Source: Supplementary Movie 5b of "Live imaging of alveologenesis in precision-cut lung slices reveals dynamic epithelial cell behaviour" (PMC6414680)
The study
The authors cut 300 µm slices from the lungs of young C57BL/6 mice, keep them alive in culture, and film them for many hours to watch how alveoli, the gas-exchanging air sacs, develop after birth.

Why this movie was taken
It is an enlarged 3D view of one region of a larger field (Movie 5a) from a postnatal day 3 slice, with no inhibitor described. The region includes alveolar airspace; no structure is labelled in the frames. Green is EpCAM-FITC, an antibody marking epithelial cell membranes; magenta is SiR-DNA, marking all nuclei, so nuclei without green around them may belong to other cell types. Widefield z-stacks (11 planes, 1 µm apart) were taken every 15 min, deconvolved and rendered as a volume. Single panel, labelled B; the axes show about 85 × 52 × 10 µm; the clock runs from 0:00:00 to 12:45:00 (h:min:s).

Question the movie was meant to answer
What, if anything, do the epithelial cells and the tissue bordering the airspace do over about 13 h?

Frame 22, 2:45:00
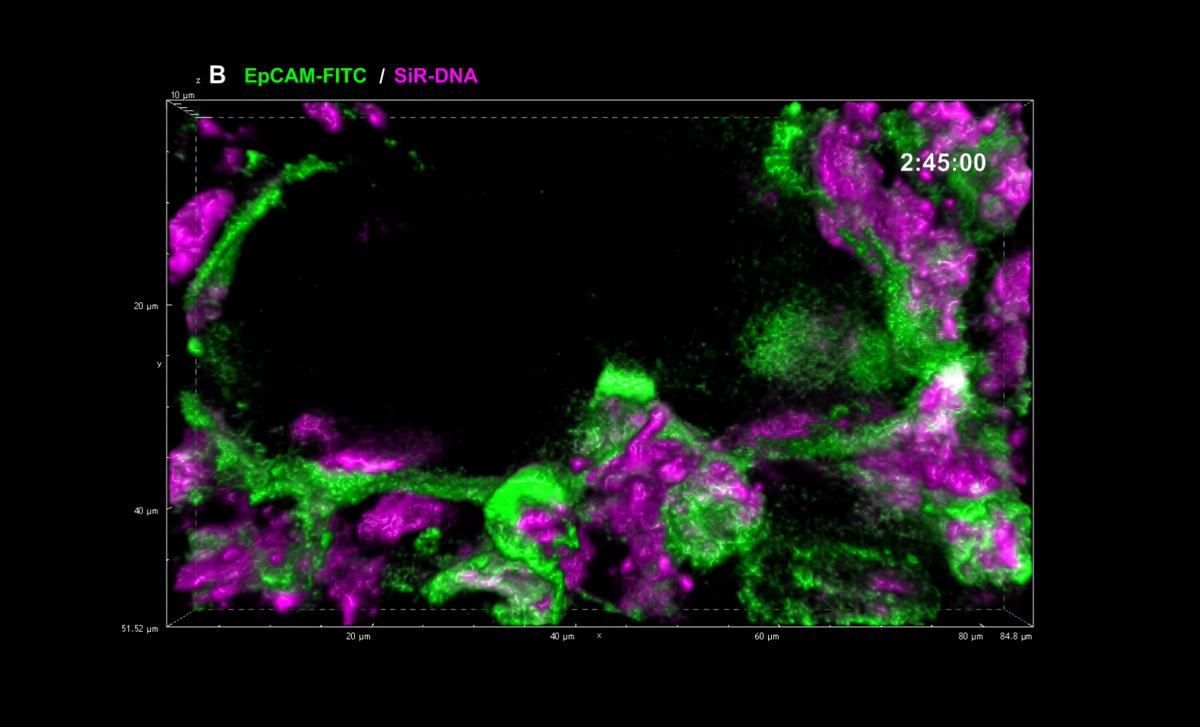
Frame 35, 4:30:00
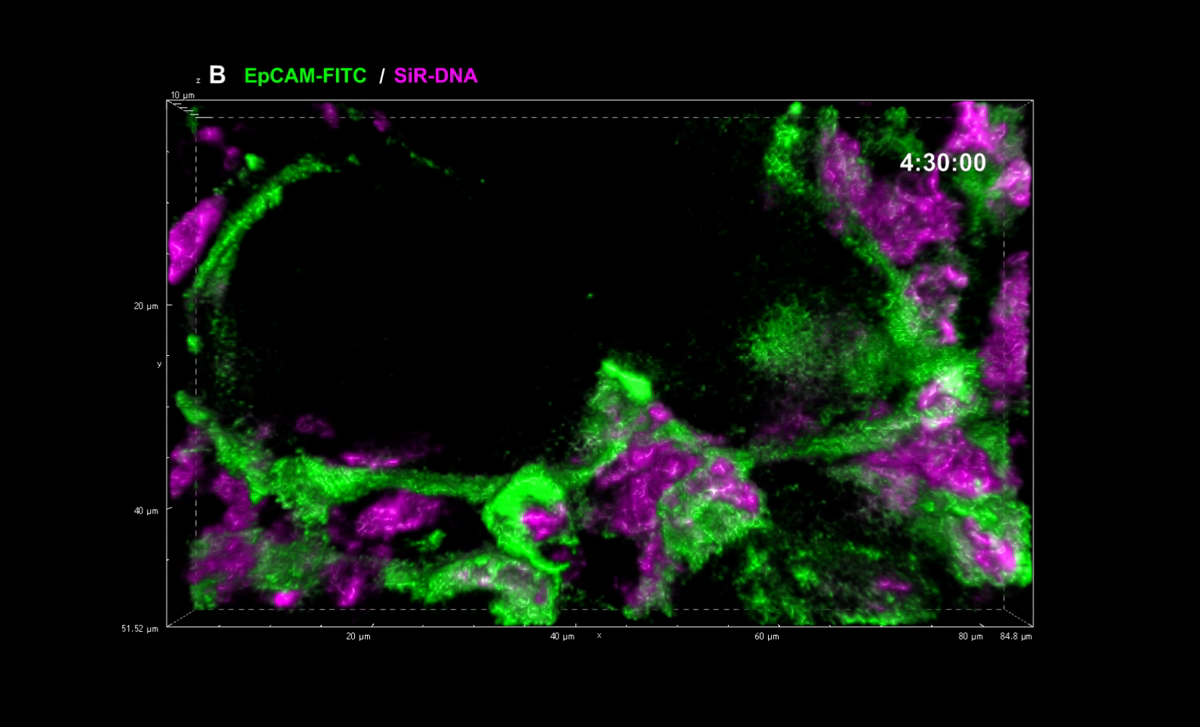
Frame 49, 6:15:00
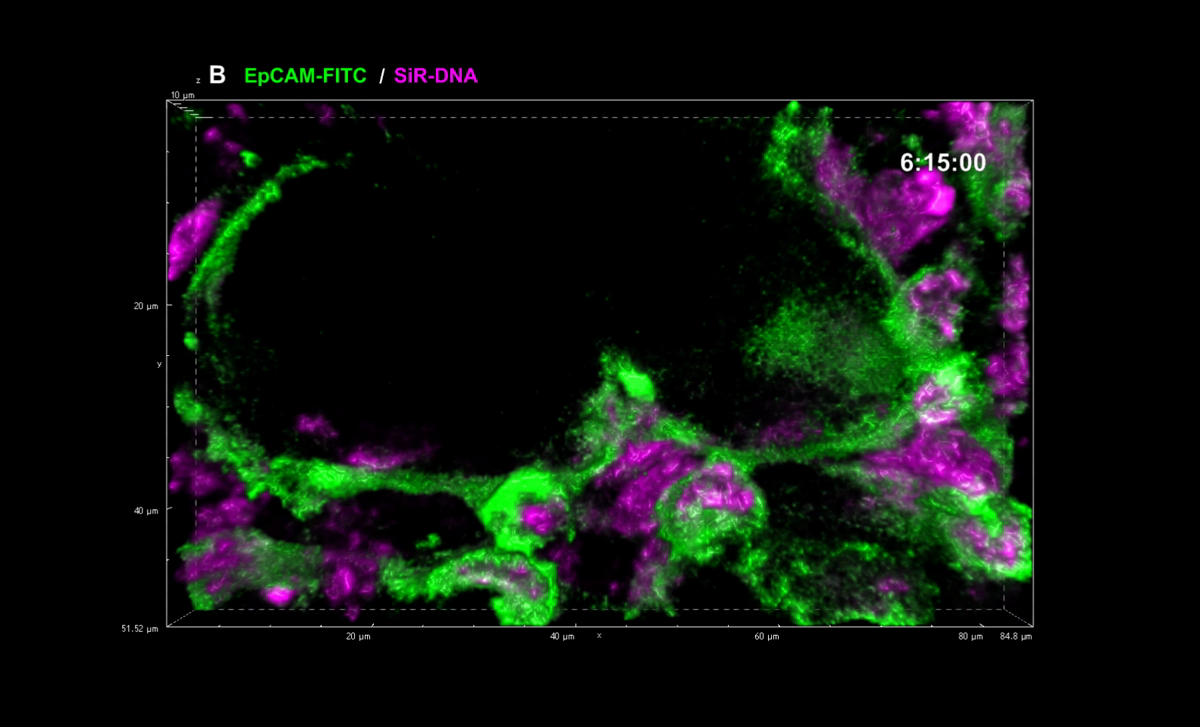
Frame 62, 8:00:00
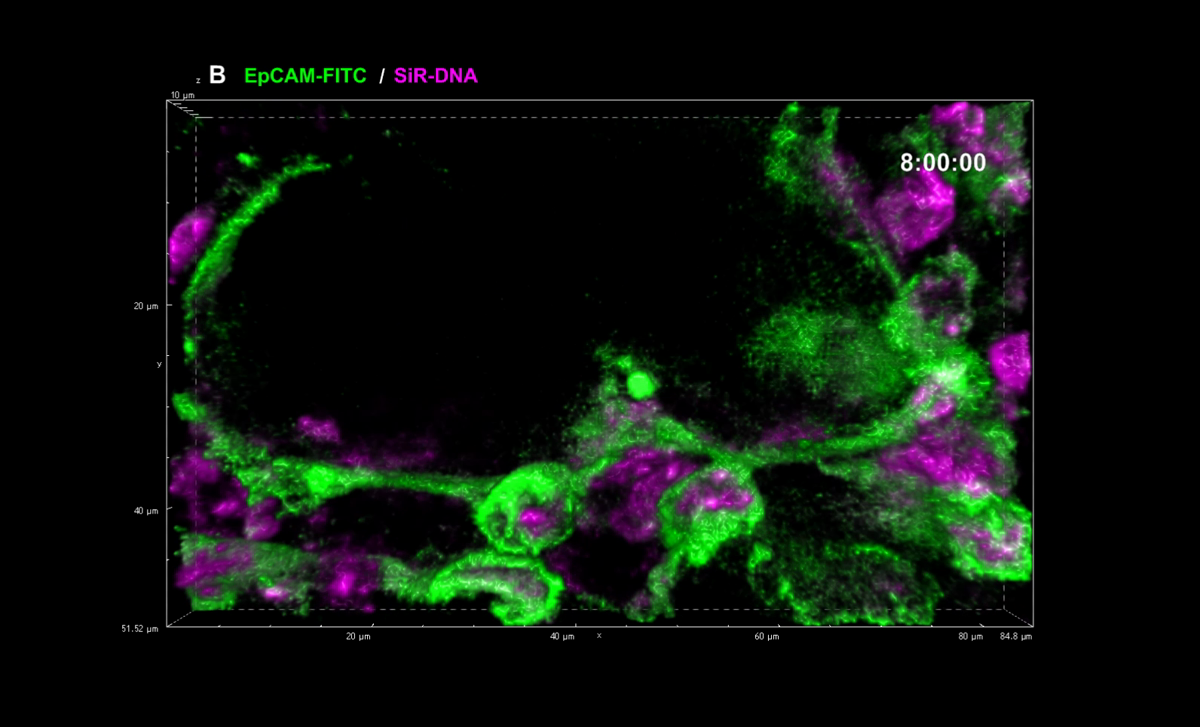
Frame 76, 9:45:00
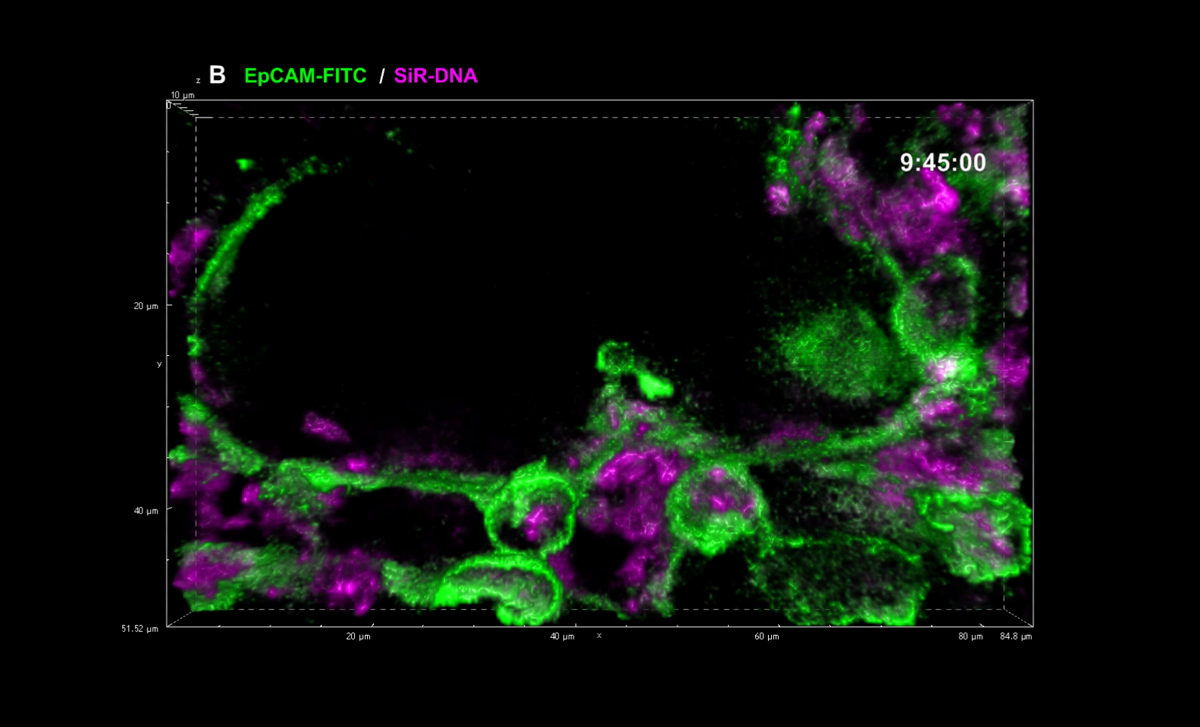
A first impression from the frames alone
The crest's epithelial tip extends while cycling through cap, slanted peak, ball, wedge with hollow loop, and strand. Seen: a flat EpCAM cap rises from about 2:15-2:30, tilts from 3:15, rounds into a small nucleus-free ball by 8:00, becomes a wedge with a hollow loop by 9:45 and then a slanted strand still joined to the crest. It ends about 2-3 µm farther into the airspace, while the nuclear core does not follow. Inference: an epithelial protrusion probes or extends ahead of any stromal core. This differs from the usual view that mesenchyme at the septal tip leads. A bleb or dying fragment on the crest, or a tilted cell moving through a 10 µm stack, remains possible.

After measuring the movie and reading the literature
A lung crest's epithelial tip reshapes, barely advances
In one ridge of one newborn mouse lung slice, the epithelial tip thins over 13 hours from a bright cap into a strand and bead and moves about 2 µm into the airspace; the authors already show this as septation, and the movie cannot tell whether epithelium leads or merely covers other cells.

Three tests that the claim needs could not be run: original depth planes, a label for stromal cell bodies, and a death marker. Everything below concerns one crest in one recording.

Secondary crests are ridges thought to subdivide newborn lung airspaces. The first reader saw the epithelial tip of one crest pass through several shapes and suggested that epithelium leads the underlying tissue.

The shape change is real. A bright EpCAM cap tilts, shortens to a bead and ends as a wedge joined to a thin strand, with a dark gap beneath. A second rendering of the same recording agrees. It is one ordered change, not cycling, and the solitary 'ball' at 8 h is only the saturated part. Neither of the two other crests viewed shows this sequence.

The advance is small. The tip is still until about 2:15, moves at 0.26 µm/h until about 9:45 and stalls. Net rise is 1.5-2.3 µm in 5b depending on threshold and 2.7 µm in 5a; drift is about 0.3 µm and the local floor moves -0.5 to +0.8 µm. The adjacent lower wall moves at most 0.81 µm, but two rays at the lower-left corner move in about 2 µm without a crest. The bright body slides sideways rather than forward after about 3 h.

That epithelium leads is not established. The apparent retreat of nuclei reverses with threshold and accompanies a halving of SiR-DNA signal throughout the view. That dye shows nuclei, not cell bodies, so a capillary or myofibroblast process in the tip would be invisible. In the one crest with endothelium labelled, endothelium lies near its end.

Best explanation: slow thinning and spreading of the crest's epithelial cover, seen partly edge-on. Depth tilt and a dying fragment remain possible; unchanged sharpness of neighbours is weak evidence against a large focus shift, and the paper's live/dead images are from adult slices.

The source paper already presents this event: the crest carries the red arrow in Fig. 3 and Movie 5a, the text describes an EpCAM-positive structure protruding into the airspace, and reviewers were told the projection is epithelial with EpCAM-negative nuclei at its base. The summary diagram omits it. Only the shape sequence and timing are added.

Later deep 4D imaging found no dividing septa in over 2,000 h and attributed apparent tips to limited-depth views. One 2 µm advance cannot settle that.

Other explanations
(a) Tilt or depth shift of a sheet through a 10 µm stack, about 25%. For: the neighbouring plump cell goes from textured surface to ring, an airspace nucleus vanishes by about 2 h, two distant wall rays move as much, and a reviewer noted focal drift in other original movies. Against: hazy and neighbouring cells keep similar sharpness overall (weak, since depth was not measured), and a gap opens inside the tip. (b) Bleb, shed or dying epithelial fragment, about 15%. For: saturated, shrinking, nucleus-free body, static in the last hours; general loss of SiR-DNA. Against: stays attached; the paper states few dead cells deep in the slice, though its live/dead images are from adult slices and show some dead cells in the middle core too. (c) Pure display effect (saturation, fading, magenta hiding green), about 5%: explains the isolated 'ball' and much of the vanishing red core, not the same strand and gap in two renderings.

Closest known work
Nearest: PMC6414680 (source; opened in passages): same crest, same extension, same epithelial claim. Left as new: only the tip-shape sequence and timing in n = 1 crest. PMC11949025 (opened in passages): 4D light-sheet of living mouse lung slices, P5 onward; epithelial outgrowth through mesenchymal rings, no dynamically subdividing septa in more than 2,000 h of data, apparent septal tips attributed to 2D or limited-depth views; it cites the P3 slice work as concordant for clustering and extension. It bears against reading this 10 µm stack as a septum growing into free space. PMC7217702 (opened in passages): secondary septa are AT1 cells covering myofibroblasts, connective tissue and capillaries; no tip dynamics in the passages read. PMC10912381, PMC8618598 (not opened; abstract openings): myofibroblast contraction on endothelial basement membrane; a review.

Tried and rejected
Ring-versus-centre intensity and line profiles of neighbouring cells as depth markers: positions missed some cells; not used, so depth shift is untested. One sharpness box lay in an empty area (BR cell). Floor-edge tracker hit its window limit, as did the first 5a tip track, redone with a larger window. Rays at 10-30 degrees cross the crest obliquely and jump by 4-18 µm; not used to measure the tip. The crop in a check missed the tip. Movie 14 was too coarse.

